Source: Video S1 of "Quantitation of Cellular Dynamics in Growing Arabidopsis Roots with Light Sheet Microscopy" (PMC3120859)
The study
The authors build a light sheet microscope with a perfused growth chamber to film a vertically growing Arabidopsis root for days, and write software that follows the root tip, tracks its nuclei and looks for cell divisions.

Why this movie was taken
It shows the 29 hour interval used for the paper's nuclear tracking and division analysis. One living root tip expresses 35S::H2B::YFP, a histone fused to yellow fluorescent protein, so the bright spots are nuclei (shown in white); cell walls are not labelled. The plantlet is in liquid medium at 23 °C under constant light, with no other treatment. Each frame is a maximum intensity projection of a deconvolved stack along the optical axis, so nuclei at different depths overlap. Single panel, one frame every 10 min, clock in hours, scale bar 50 µm. Between scans the stage is moved to keep the growing tip in view, so position in the frame does not show total growth. The paper does not say whether the frames were further aligned for this movie.

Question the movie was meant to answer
How, if at all, do nuclei in the root tip move relative to one another, and can divisions be seen, and where?

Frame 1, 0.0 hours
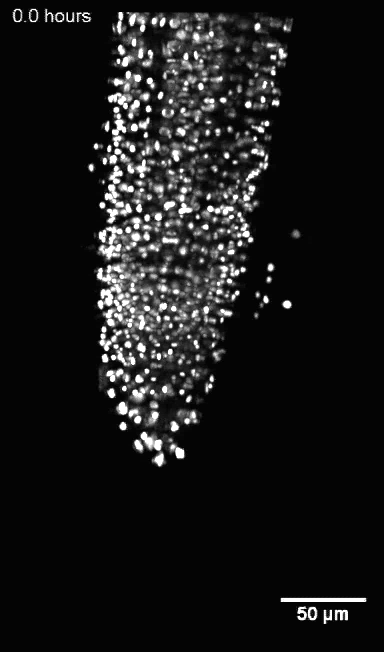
The growing tip of an Arabidopsis root maintains itself by making cells near its end and displacing older ones shootward. Around a small, rarely dividing quiescent centre, stem cells supply files of epidermis, cortex, endodermis and vascular tissue, and, toward the tip, the root cap that covers them. In the meristem, cells grow slowly and divide, mostly across the file; farther shootward they stop dividing and elongate rapidly, driving the tip forward. H2B::YFP marks chromatin, so nuclear spacing reports growth between cells, and condensed chromatin splitting into two sets would reveal mitosis. The movie asks whether nuclei separate faster in some regions, and where divisions occur.

The root appears intact, its nuclei crowded through most of the roughly 260 µm in view, as expected of a meristem with small cells. Nuclei at the extreme tip are larger and sparser, fitting root cap, while the few lying free beside the flank probably belong to shed cap cells. Shootward, some nuclei look like rings, probably because the nucleolus excludes histone. One compact transverse bar in the mid-meristem could be a metaphase plate, but neighbouring nuclei overlapping in projection could look the same. Growth and division cannot be judged from this single time point.

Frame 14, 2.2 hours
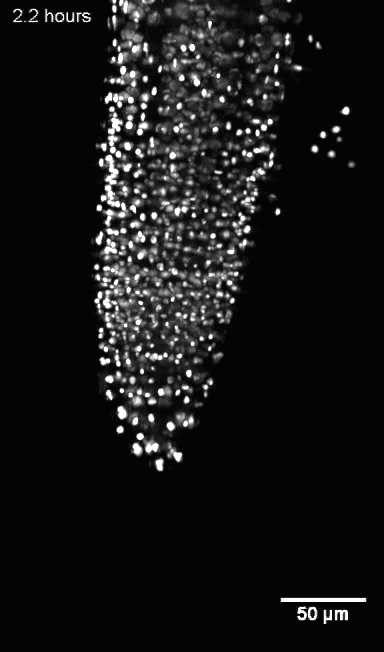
The root is most likely growing forward past its own discarded cells. Most of the free nuclei beside the flank shift about 100–110 µm shootward relative to the tip in 2.2 hours, roughly 45–50 µm per hour. Tip tracking holds the root in view, so shed cap cells left in the medium would fall behind at about the growth rate. One or two lying farther from the group's centre move at nearly 70 µm per hour for part of the time, though, so flow in the perfused medium probably adds to growth and this is only a rough estimate.

The terminal cap nuclei keep nearly the same arrangement, and the meristem in view extends by less than 1% per hour, so most elongation presumably comes from cells farther shootward. By the end, two nuclei stand just off the mid-meristem flank, perhaps lateral root cap cells starting to peel away.

The suspected metaphase plate was not one: its bar dims within 20 minutes into a short transverse row of neighbouring nuclei that stays in place for more than an hour. A better candidate lies about 145 µm behind the tip. A nucleus flattens into a transverse bar by 1.3 hours and is replaced at 1.5 hours by two compact spots aligned along the file, 3 to 4 µm apart. One then fades, so this division is probable rather than proven.

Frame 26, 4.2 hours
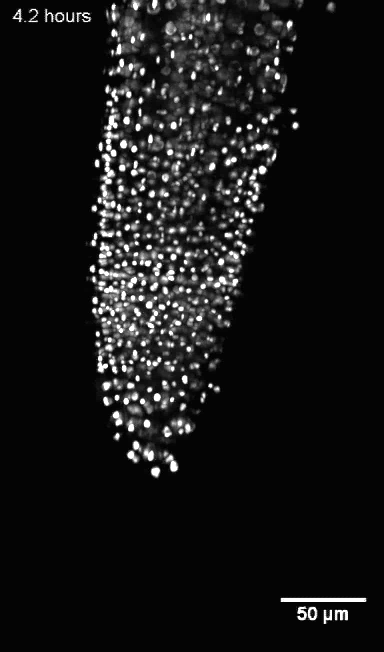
The root keeps advancing past its shed cells while cells in its meristem divide. The last free cells fall behind the tip at about 48 µm per hour, matching the earlier estimate, though this still cannot rule out drift in the medium.

The pair of nuclei off the flank now looks detached, or nearly so: it slips shootward by roughly 55 µm relative to the tip, past flank nuclei that barely shift. It moves at only about half the speed of the free cells, so the root surface or slower medium beside it is probably holding it back. This supports lateral root cap cells peeling away.

About 215 µm behind the tip one cell passes through mitosis. Its nucleus condenses into a compact transverse bar at 3.0–3.2 hours, a metaphase plate. At 3.3 hours two parallel bars lie about 5 µm apart along the file, and by 3.7 hours the daughter nuclei are nearly 8 µm apart. At least two more cells, about 140–155 µm behind the tip, split the same way, with daughters first apart at 3.0 and 3.7 hours. These divisions run across the file and so add cells to its length.

The terminal cap keeps its layout, but nuclei about 200 µm from the tip lose roughly 6 µm on it. The meristem is now extending by about 2.5% per hour, faster than before.

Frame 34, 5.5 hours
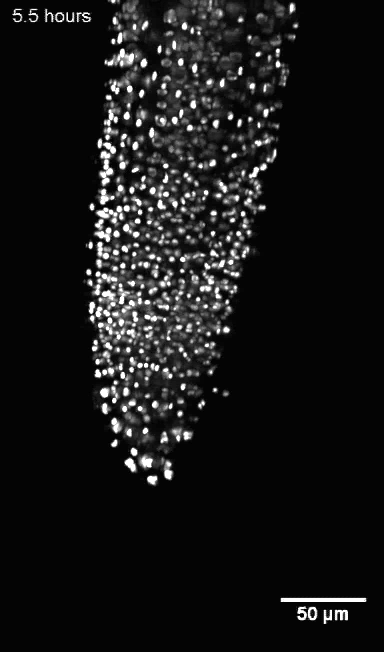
Cells across the meristem are dividing now, within an hour of one another. Four nuclei, roughly 100–180 µm behind the tip, round up, flatten or lengthen, and then part along their files, with daughters first distinct at 4.5, 4.7, 4.8 and 5.0 hours. In the last three the daughters start 3–4.5 µm apart and are 7–9 µm apart within about half an hour, the pace of anaphase and telophase rather than of growth. They lie in separate files, so nothing suggests a single coordinated wave.

The root probably loses its two peeled lateral root cap cells completely. Their nuclei shift shootward relative to the tip at roughly 60–80 µm per hour and are no longer visible by 4.8 hours. That is faster than the half speed noted earlier, as expected once their hold on the surface is lost, but it matches or exceeds the earlier free-cell estimate, so flow in the medium may add to growth.

Closer to the tip, a cap nucleus edges a few micrometres outward from its neighbour, mostly by 4.8 hours, then stays abreast of the tip. It is probably in a loosening cell that remains attached.

Flank nuclei about 150 µm from the tip fall back only around 4–5 µm while the terminal cap keeps its layout. The meristem is extending at nearly 4% per hour.

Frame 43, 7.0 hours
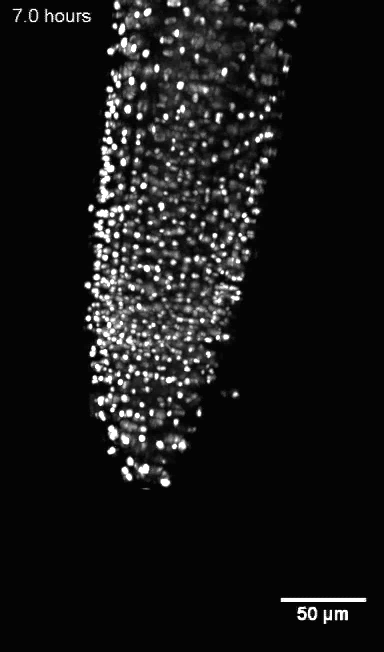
The meristem keeps dividing while the root cap loosens at its outer surface. About 185 µm behind the tip, a nucleus becomes a tilted metaphase bar at 5.5 hours and two daughters at 5.7 hours, which move from about 5 to 8 µm apart by 6.2 hours. Near 195 µm another bar at 5.8 hours becomes a pair by 6.0 hours. Near 220 µm a large nucleus with a dark centre condenses by 6.3–6.5 hours and splits into two flattened sets by 6.7 hours, so the dark centre, probably its nucleolus, is lost as mitosis begins.

The outermost nucleus at the tip moves about 3–4 µm ahead of its neighbours by 6.3 hours, probably as the oldest cap cell loses its grip on the cells beneath. At 7.0 hours only a flat sliver of it remains, most likely because it is cut by the edge of the recorded volume, so neither shedding nor death is shown.

On the flank, the loosening cap nucleus and a dimmer companion move 6–7 µm outward and slip only a few micrometres shootward relative to the tip. Free cells fell back at nearly 50 µm per hour, so these two are probably still tethered.

A protruding flank nucleus about 160 µm from the tip falls back by about 4 µm. The meristem as a whole extends by about 4% per hour.

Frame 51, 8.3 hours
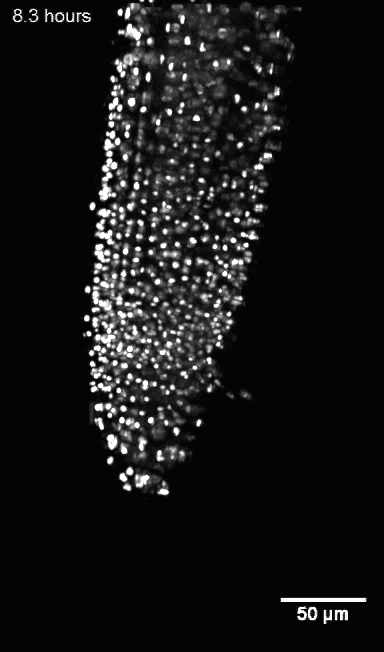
The lateral root cap keeps peeling while the meristem behind it reaches its fastest extension so far. The two loosened nuclei move outward again, by roughly 4–6 µm, and spread slightly apart, yet slip only about 4–5 µm shootward relative to the tip in 1.3 hours. A free cell would have fallen back by over 60 µm, so they probably remain anchored; dim nuclei between them and the flank suggest a strip of connected cells lifting.

Two matched flank nuclei, about 115 and 160 µm from the tip, fall back by roughly 3 and 6 µm while the terminal cap group keeps its layout. Little of that arises in the cap, so the meristem itself is stretching by nearly 5% per hour, spread along its length.

The outermost cap sliver strengthens at 7.8 hours and is absent at 8.3. This flicker supports clipping at the edge of the recorded volume, so it does not show shedding.

A cell about 180 µm behind the tip divides. A compact transverse bar at 7.2 hours becomes two sets about 4 µm apart at 7.3 hours; both appear as short tilted bars as they move to about 7 µm apart by 7.8 hours, when they probably begin to reform daughter nuclei.

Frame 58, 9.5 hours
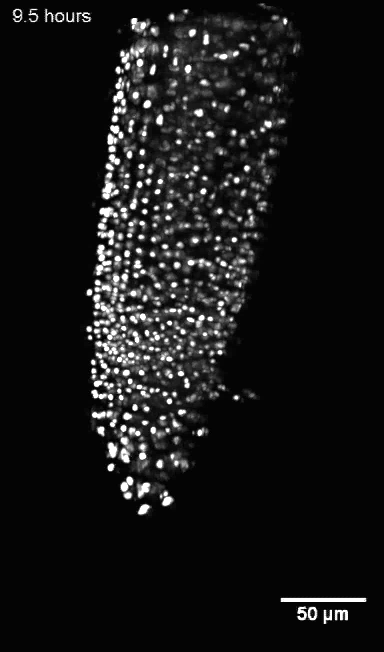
The oldest cap cell is still alongside the root: its nucleus returns as a flat-edged piece at 8.5 hours and is whole by 8.7. This strengthens the clipping explanation for its earlier disappearance. It then holds about 5 µm ahead of the nearest terminal nucleus, so its cell is probably loosened but still attached.

The two lifted flank nuclei move only about 3 µm farther outward and 4–5 µm shootward relative to the tip, slower peeling than before. They remain at the end of a dim strip of nuclei, fitting cells tethered by their walls.

Two matched flank nuclei, about 115 and 160 µm from the tip, fall back by roughly 3 and 6 µm. The meristem is still extending by about 4.5% per hour, near the peak reached in the previous interval; the farther nucleus dims at the end, perhaps leaving the well-imaged depth.

A compact, slightly tilted bar appears in the young meristem about 110 µm behind the tip at 9.5 hours, the form a metaphase plate took before earlier divisions here. A flank cap nucleus also looks double by 9.5 hours; without a plate or tracked separation, two overlapping nuclei coming apart is equally likely.

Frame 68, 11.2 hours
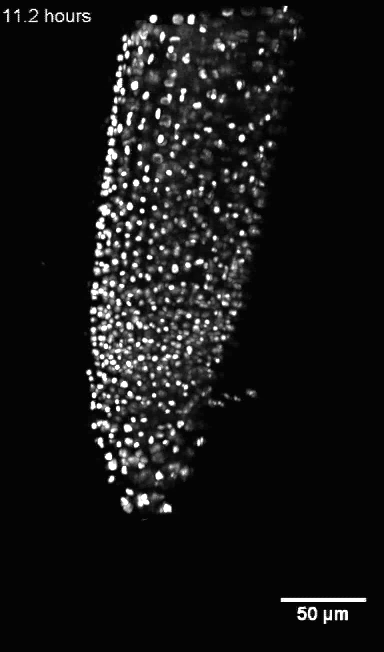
The meristem goes on dividing while the lateral root cap strip stays tethered and its free end is gradually left behind. The plate seen at 9.5 hours, about 110 µm behind the tip, has become two chromatin sets 6 µm apart at 9.7 hours and 10 µm by 10.0 hours. At least three more cells, about 130–160 µm back, separate into daughters at 10.0, 10.8 and 11.0 hours. In each, the two sets start 3–5 µm apart and reach 7–8 µm within about 20–30 minutes.

The end nuclei of the strip slip about 6–7 µm shootward relative to the terminal cap in 1.7 hours, far less than a free cell would, and stop moving outward. A chain of nuclei now links them more visibly to the flank, supporting the idea of connected cells lifting as a strip.

The terminal cap group and the flank nuclei up to roughly 80 µm behind it move forward almost as one, so little growth separates them. A protruding flank nucleus about 100 µm back loses only 1–2 µm on the tip before fading. Extension farther back is easing, to about 3.5% per hour.

The oldest cap nucleus shrinks to a sliver by 10.3 hours as the tip advances in view, most likely clipped again rather than shed. The double flank nucleus stays closely paired without clear separation, so it is not shown to be a division.

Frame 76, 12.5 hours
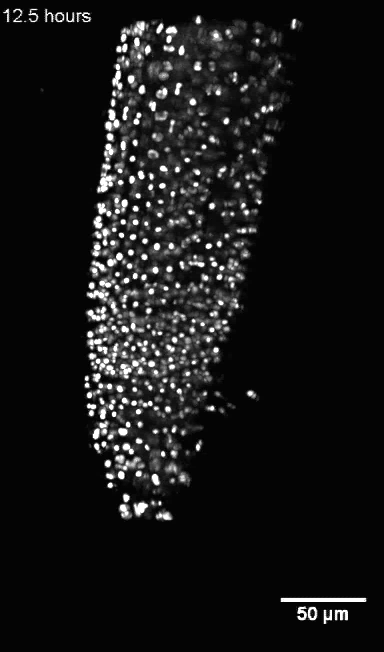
The peeling strip of lateral root cap is probably being drawn out between its attached base and its lagging free end. The end nuclei slip about 4 µm shootward relative to the terminal cap and barely move outward, while the intermediate nuclei stay nearer the flank and travel forward with the root. The gap to the nearest of them widens from roughly 9 to 14 µm, so the end cells may be closer to letting go, though dim linking nuclei could have faded from view.

Farther back, a ring-shaped nucleus about 200 µm from the tip loses roughly 7 µm on it, if matched correctly. That is near 3% per hour, again fitting slow extension spread along the meristem rather than concentrated at the cap.

The oldest cap nucleus is no longer visible from 12.0 hours, and a terminal nucleus also becomes flat-edged, so clipping remains more likely than shedding. No separating chromatin sets can be followed, so division remains unproven.

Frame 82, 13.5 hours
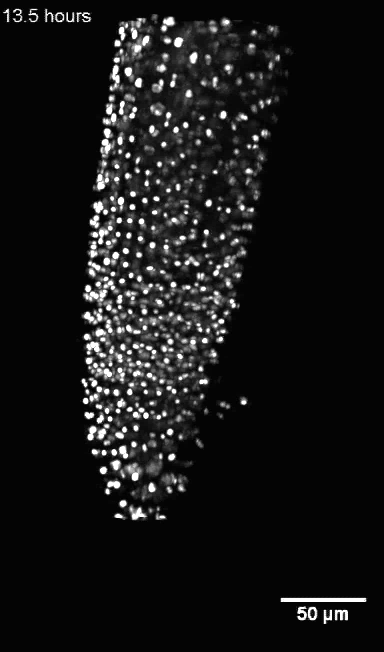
The peeling strip of lateral root cap now stays with the root, so its tether seems to be holding. Its end nuclei travel forward with the cap, slipping no more than about 1 µm shootward in an hour, when a free cell would fall back nearly 50 µm. They also settle 2 µm or so toward the flank, and the gap to the nearest linking nucleus narrows from about 14 to 11 µm. This weakens my earlier suggestion that the end cells were close to letting go; the strip is probably a flexible flap of wall-linked cells that swings slightly in the medium.

Behind the cap, extension continues: a bright nucleus roughly 180 µm from the tip falls back about 6 µm relative to the cap, if matched correctly, again near 3% per hour.

The meristem is also making cells. Two nuclei about 125 and 150 µm behind the tip each give way at 13.0 hours to a pair aligned along the file, about 4 µm apart at first and 6–8 µm within half an hour. A third, near 165 µm, flattens into a plate at 13.3 hours and is a pair by 13.5 hours, and a fourth, near 150 µm, forms a plate at 13.5 hours.

The terminal cap nuclei become flat along one shared line as the tip advances in view, so they are clipped rather than shed.

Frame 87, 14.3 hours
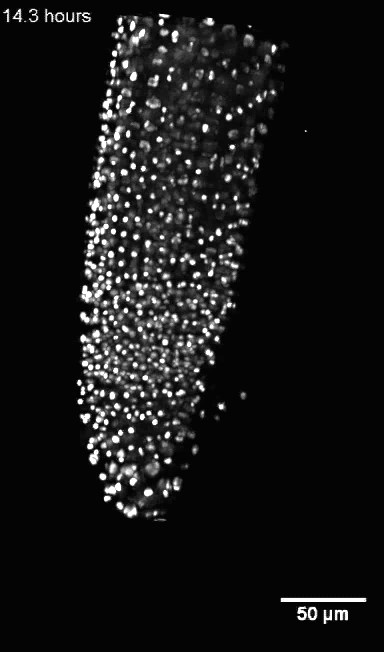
The meristem completes several divisions close together while the peeling lateral root cap flap holds. The plate seen about 150 µm behind the tip at 13.5 hours splits into two sets 4 µm apart at 13.7 hours, and they are nearly 8 µm apart by 14.2 hours. Two other nuclei, about 115 and 155 µm back, form bars at 13.8 and 14.0 hours and are pairs one scan later. Each metaphase plate lasts only one or two scans, so cells in mitosis are easily missed at this frame interval.

The flap's free end lags again. The end nucleus slips about 4–5 µm shootward relative to the large pale cap nucleus, mostly by 14.0 hours, then keeps pace. A free cell would fall back about 40 µm. Its gap to the nearest linking nucleus reopens from about 11–12 to 14 µm, which fits the back-and-forth swing of a flexible, wall-linked strip better than steady detachment.

Several terminal cap nuclei that were cut flat are round again by 14.3 hours, confirming that clipping hid cells still on the root. Their layout shifts within ten minutes, briefly forming an oblique arc at 14.2 hours; loosely held cap cells may be moving, but tip motion during a scan could produce the same distortion.

A ring-shaped nucleus about 210 µm back loses roughly 6 µm relative to the pale cap nucleus, if matched correctly, again near 3% per hour.

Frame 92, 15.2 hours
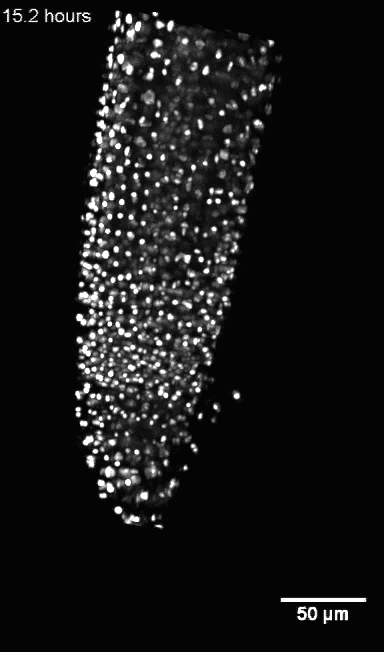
The peeling lateral root cap flap settles back toward the root while staying tethered. Its end nucleus swings about 4 µm toward the flank and the nearest linking nucleus about 3 µm, their gap holding near 14 µm. The end slips only about 2 µm shootward relative to the pale cap nucleus, mostly early, when a free cell would fall back about 40 µm. Movement as a unit supports wall-linked cells bending together in the medium rather than separating.

The oldest cap nucleus reappears as a flat-edged piece at 14.5 hours and remains a fragment, consistent with continued attachment and clipping.

A ring-shaped nucleus about 210 µm from the tip loses roughly 6 µm on the pale cap nucleus, if matched correctly, about 3% per hour.

At 15.2 hours four compact nuclei form a square about 190 µm back, two pairs each spaced some 6 µm along the files. Two neighbouring cells may have just divided, but I cannot trace separating chromatin, so chance overlap remains possible.

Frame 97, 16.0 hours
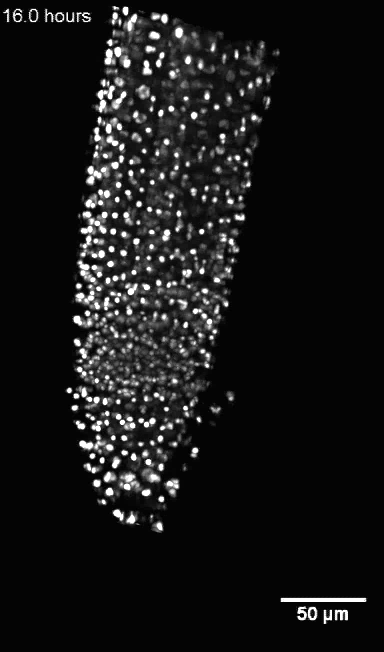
The lateral root cap may now be loosening on both flanks. Opposite the existing flap, a nucleus about 80 µm from the tip comes to stand some 5 µm outside its neighbours, clearly so from 15.7 hours. Its position along the root jumps between scans, so neighbouring cap cells may be confused, but the new bulge persists.

The older flap keeps folding inward: its end nucleus swings steadily about 4 µm toward the root while the nearest linking nucleus barely moves sideways, closing their gap from about 14 to 11 µm. This fits a flexible tethered strip. The end nucleus dims, but so do its neighbours, so this does not show death.

The partial nucleus at the extreme tip is nearly whole from 15.8 hours, again favouring clipping over shedding. A ring-shaped nucleus far up the meristem loses roughly 6 µm on the cap, near 3% per hour. The square of four compact nuclei no longer stands out, leaving those possible divisions unproven.

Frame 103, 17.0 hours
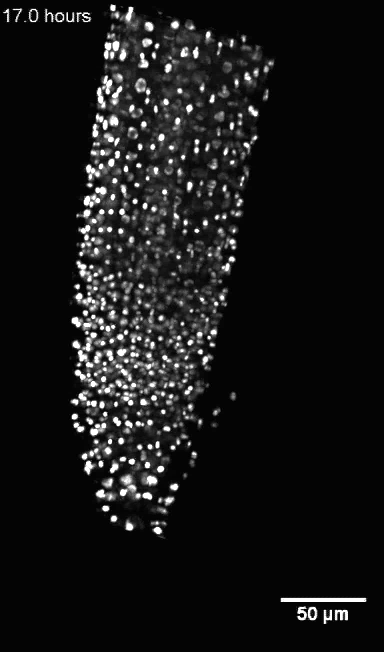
The older lateral root cap flap stays tethered and swings out again: its end nucleus moves about 2 µm away from the root, mostly by 17.0 hours, and its gap to the nearest linking nucleus reopens from about 11 to 13–14 µm. It slips only about 3 µm behind the terminal cap nuclei, where a free cell would fall back nearly 50 µm. It brightens sharply at 16.5 hours and is dim again by 17.0, so its brightness says little about cell health.

On the opposite flank, the nucleus I took for a new bulge is back in line with its neighbours by 17.0 hours. My suggestion that the cap was loosening there is not supported.

A ring-shaped nucleus far up the meristem falls steadily behind the terminal cap by 6–7 µm, near 2.5% per hour, again fitting slow extension. Meristem nuclei nearer the cap stand out more while those farther shootward fade, in whole bands, so changing image quality is likelier than chromatin condensation. No separating chromatin sets can be followed.

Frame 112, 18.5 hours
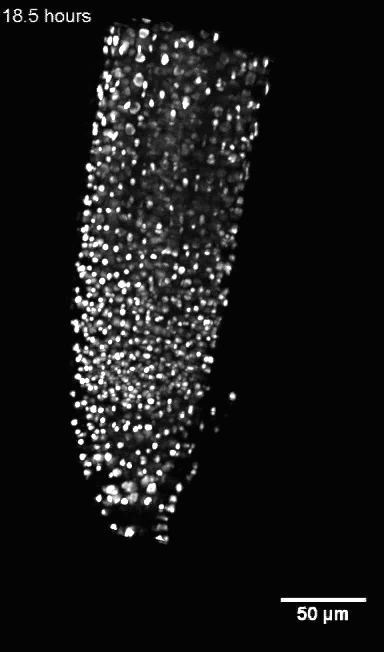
The meristem's extension is slowing, and the peeling lateral root cap flap remains tethered. Across the whole meristem nuclei now separate along the root by about 2.4% per hour, down from a little over 3%, so two ring-shaped nuclei far up it lose only about 5–6 µm on the terminal cap in 1.5 hours. The drop shows at many positions at once, so it is not a matching error. Slower cell expansion is the direct reading; whether age, light exposure or the chamber causes it is not shown.

The flap's lag now develops nearer its base. The nucleus between the attached base and the first linking nucleus moves forward with the cap while the linking nucleus stays back, so their separation widens gradually from about 8 to 11 µm; the linking-to-end gap holds near 14 µm. The outer flap is probably trailing as a unit, with the strip bending or stretching near the root. Its end nucleus swings out about 2 µm, then returns, and slips only about 3 µm behind the terminal cap, when a free cell at the early rate would fall back over 70 µm.

The linking nucleus briefly appears as two side-by-side spots between 17.3 and 18.0 hours, then as one again. Overlapping nuclei fit better than division.

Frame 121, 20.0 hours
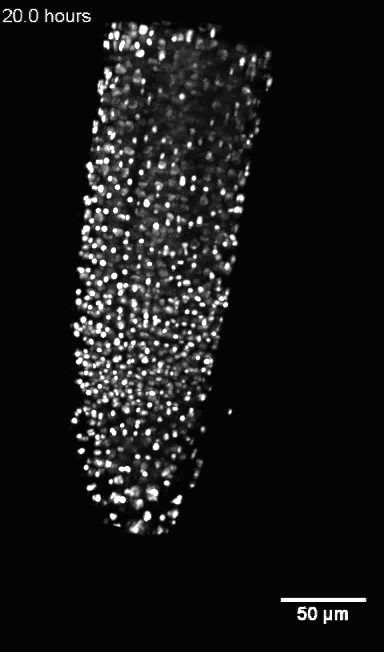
Growth in the meristem slows further, but cells still divide. Nuclei now separate along the root by only about 1.3% per hour, under half the rate two hours earlier. About 165 µm behind the tip a nucleus widens into a transverse bar near 18.7 hours and is two sets, 6 µm apart, at 19.0 hours. Another near 160 µm splits at 19.3 hours, its daughters moving from about 5 to more than 8 µm apart by 19.7 hours.

The lateral root cap flap changes shape and may be coming apart, though its end cell still has not been left behind. The nearest linking nucleus and its dim companion are gone by 19.0 hours, while the nucleus at the base stays on the flank and travels with the cap. The end nucleus then moves tipward, gaining about 6 µm on the cap, mostly by 19.3 hours. A hidden tether swinging in depth fits best, so the trailing I described earlier was probably partly swing rather than stretching.

The end nucleus turns dim and diffuse from 19.3 to 19.7 hours, then small and compact by 20.0. Lateral root cap cells are known to undergo programmed death, and the linking nuclei faded just before, but leaving and re-entering the well-imaged depth could look the same.

Nearer the tip, a short row of flank cap nuclei edges outward about 3 µm, possibly another patch loosening.

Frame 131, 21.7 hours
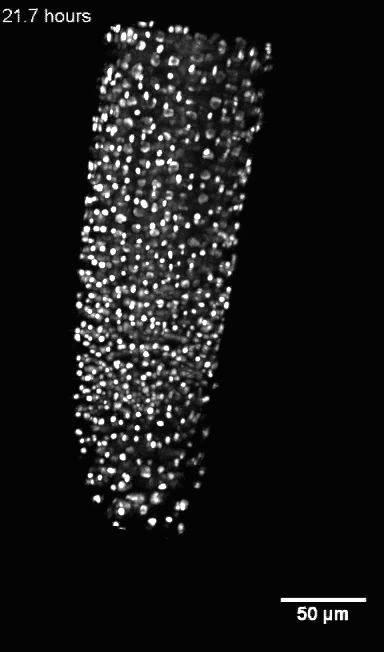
The last visible nucleus of the lateral root cap flap disappears beside the root, so its cell may be completing programmed death. It dims progressively from 20.0 hours, is barely visible at 21.3 and gone by 21.7, while nearby flank nuclei do not fade in step. Until then it slips only about 2 µm behind the pale cap nucleus, so it was probably still tethered and not swept away. Compaction followed by fading fits chromatin breakdown: in other studies the nuclease BFN1, released at cell death, degrades the DNA of dying lateral root cap cells [PMC11556792]. Those deaths occur at the far edge of the meristem, whereas cap cells near the tip are usually shed as a package before dying, so the position here fits less well, and turning out of the well-imaged depth could look similar.

The meristem still divides. A nucleus about 115 µm behind the tip is a pair at 20.5 hours, 4 µm apart and then 6–7 µm. Near 170 µm, a flattened nucleus wedged between two neighbours at 20.5 hours splits by 20.7 hours, its halves parting from about 6 to 11 µm by 21.0 hours.

The cap and youngest meristem move forward together: a bright nucleus about 50 µm behind the pale cap nucleus keeps its distance within 1 µm from 20.8 hours. Overall extension stays low, near 1.6% per hour. The outermost tip nuclei shrink to slivers by 20.5 hours and then vanish as the tip advances, again more likely clipped than shed.

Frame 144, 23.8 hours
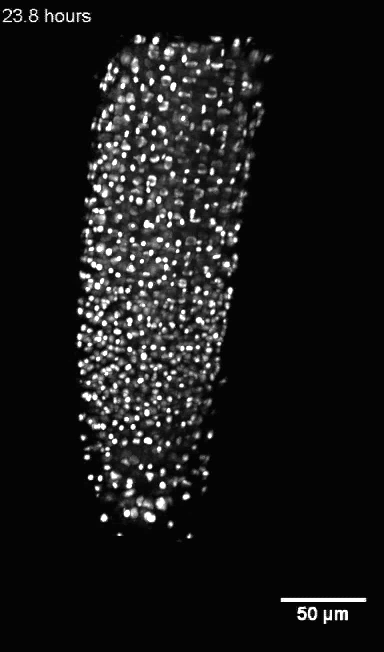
The lateral root cap may be starting to loosen at another site on the flank, while slow extension and occasional division continue beneath it. A nucleus about 90 µm from the tip comes to stand some 4–5 µm outside its neighbours, clearly so from 22.7 hours, and stays there. It falls back only about 5–7 µm relative to a terminal cap nucleus, where a free cell at the early rate would lag by roughly 100 µm, so its cell is probably still wall-linked to the root. An earlier bulge proved transient, so this one may too.

A bright nucleus far up the meristem loses roughly 7 µm on that terminal cap nucleus by 23.5 hours, if matched correctly. The meristem as a whole extends by about 1.5% per hour. The terminal nucleus itself shrinks to a sliver by the end, more likely clipped than shed.

About 165 µm behind the tip, a compact nucleus at 21.8 hours is replaced at 22.0 hours by two small spots along the file, which are bright and about 6 µm apart at 22.2 hours and 9 µm at 22.3 hours: one cell has divided. The transverse bar seen at 22.3–22.5 hours is not a metaphase plate. It is the lower daughter lying against the nucleus of a neighbouring file, and by 22.8 hours the two stand side by side as separate nuclei.

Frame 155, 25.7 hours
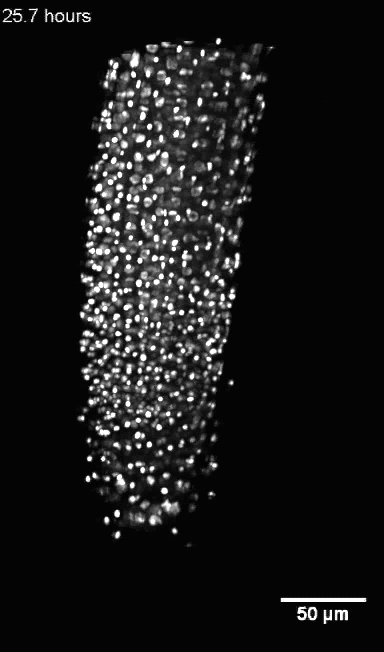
The lateral root cap probably keeps loosening at the newer site, where the cell seems to stay tethered to the root. Its nucleus, about 90 µm from the tip, moves steadily outward by some 3–4 µm relative to the neighbouring flank and is distinctly separate by 25.7 hours. It slips only about 1–3 µm shootward relative to the terminal cap. A free cell would fall back roughly 90 µm at the early rate; the root may be growing more slowly now, but the difference is still large. Unlike the earlier transient bulge, this one persists and grows, which favours peeling.

Slow meristem growth continues, at about 1.6% per hour across the field. A bright nucleus about 100 µm from the terminal cap loses roughly 3 µm on one terminal nucleus, but most of that comes after 25.0 hours and little growth is seen so close to the cap, so movement of a loose cap cell probably contributes.

The outermost nucleus appears whole near 25.0 hours and then is gone, more likely leaving the recorded volume than shed. No separating chromatin sets can be followed in this interval, although similar events were clear earlier, so divisions have become rarer or harder to see.

